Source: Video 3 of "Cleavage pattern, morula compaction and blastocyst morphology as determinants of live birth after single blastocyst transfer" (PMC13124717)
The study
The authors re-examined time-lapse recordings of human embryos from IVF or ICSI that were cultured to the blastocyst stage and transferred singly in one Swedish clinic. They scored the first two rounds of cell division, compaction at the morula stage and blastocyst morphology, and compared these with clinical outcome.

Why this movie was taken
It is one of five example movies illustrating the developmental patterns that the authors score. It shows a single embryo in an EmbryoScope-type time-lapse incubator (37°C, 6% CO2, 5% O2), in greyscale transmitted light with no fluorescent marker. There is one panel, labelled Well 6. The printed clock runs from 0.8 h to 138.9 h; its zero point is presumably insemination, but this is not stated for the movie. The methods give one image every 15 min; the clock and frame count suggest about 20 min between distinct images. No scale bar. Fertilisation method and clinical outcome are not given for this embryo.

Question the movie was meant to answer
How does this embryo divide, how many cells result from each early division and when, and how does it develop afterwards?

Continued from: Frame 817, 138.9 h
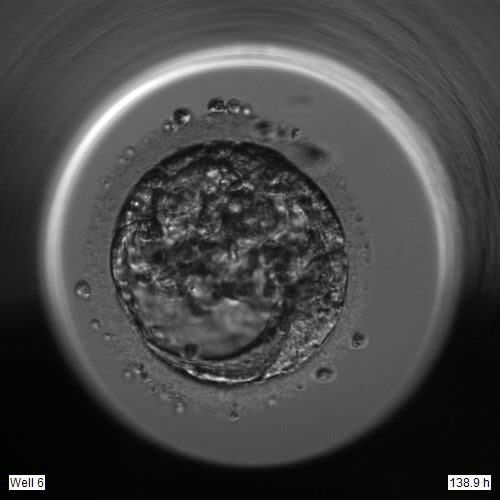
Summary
A human zygote normally cleaves one cell into two, then its blastomeres compact, and the outer ones seal and pump fluid to form a blastocyst. This zygote showed two pronuclei from 9.9 to 18.2 h and lost them by 18.9 h. By 21.3 h it had become two similar cells, but one of them split again by 23.3 h, giving three, too fast for a normal cell cycle. The larger undivided cell divided by 33.9 h, one of the fast-born pair by 36.9 h, and the other probably only by 49.4 h, after the third round had begun elsewhere at 45.9 h. The embryo had about seven cells at 47.9 h, probably eight at 49.4 h, at least nine at 54.2 h and about ten to twelve by 71.7 h. Compaction began around 77.1 h but was partial, leaving a large blastomere and fragments outside. Some cells bulged out and were drawn back between 86.1 and 89.7 h. A cavity was clear by 114.7 h and had mostly gone by 118.1 h, while a second opened. That one expanded to 123.9 h, shrank from 124.2 h and was lost by 128.2 h. The blastocyst refilled from 134.9 h to its largest size at 137.5 h, shrank abruptly by 137.9 h and was refilling at 138.9 h, still inside its zona.

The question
The movie answers this largely. The first divisions are clear: one cell at 20.9 h, two from 21.3 h and three by 23.3 h. This is rapid cleavage, with the two-cell stage lasting about two hours, and not an instant split into three. Next come four cells by 33.9 h, five by 36.9 h, six by 45.9 h and about seven by 47.9 h. These mix second- and third-round divisions, because the three lineages run at different speeds. The flank cell's division near 49 h is inferred from its lasting shrinkage and an extra cell beside it, not from a furrow. Beyond that, overlap makes counts approximate. Later development is clear in outline: partial compaction (82.7, 89.7 h) and an expanding and collapsing blastocyst (114.7–138.9 h). Spindle structure, chromosome content, inner cell mass quality and clinical outcome are not shown.

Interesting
1. A large blastomere stays outside the embryo from 82.7 h to the end, with no division seen. It flattens and plumps up as the cavity fills and empties. It may be an aneuploid or arrested cell left out through weak adhesion. I am confident of its exclusion, but the cause is a guess. Sequencing it alongside trophectoderm and inner cells, and staining E-cadherin and phospho-myosin in similar embryos, would test this.

2. The trophectoderm repeatedly leaks and reseals, and one low-volume period lasts at least six hours (128.2–134.2 h). Its junctions may be weak, or too few cells may be pumping. The collapses are clear, their mechanism is not. ZO-1 staining, fluorescent dextran entry and cell counts in similar embryos could separate these.

3. The first three cells keep very different time. The undivided first-round daughter divides after about 12.6 h, but the two cells born by the rapid split take about 13.6 and 26 h. An unequal share of chromosomes or centrosomes in that split could slow one of them. The timings are well supported except the last, and the cause is a guess. Live chromatin and spindle imaging from zygote to eight cells, with single-cell sequencing, would decide whether the rapid split was a premature second mitosis or a delayed furrow of a tripolar one.

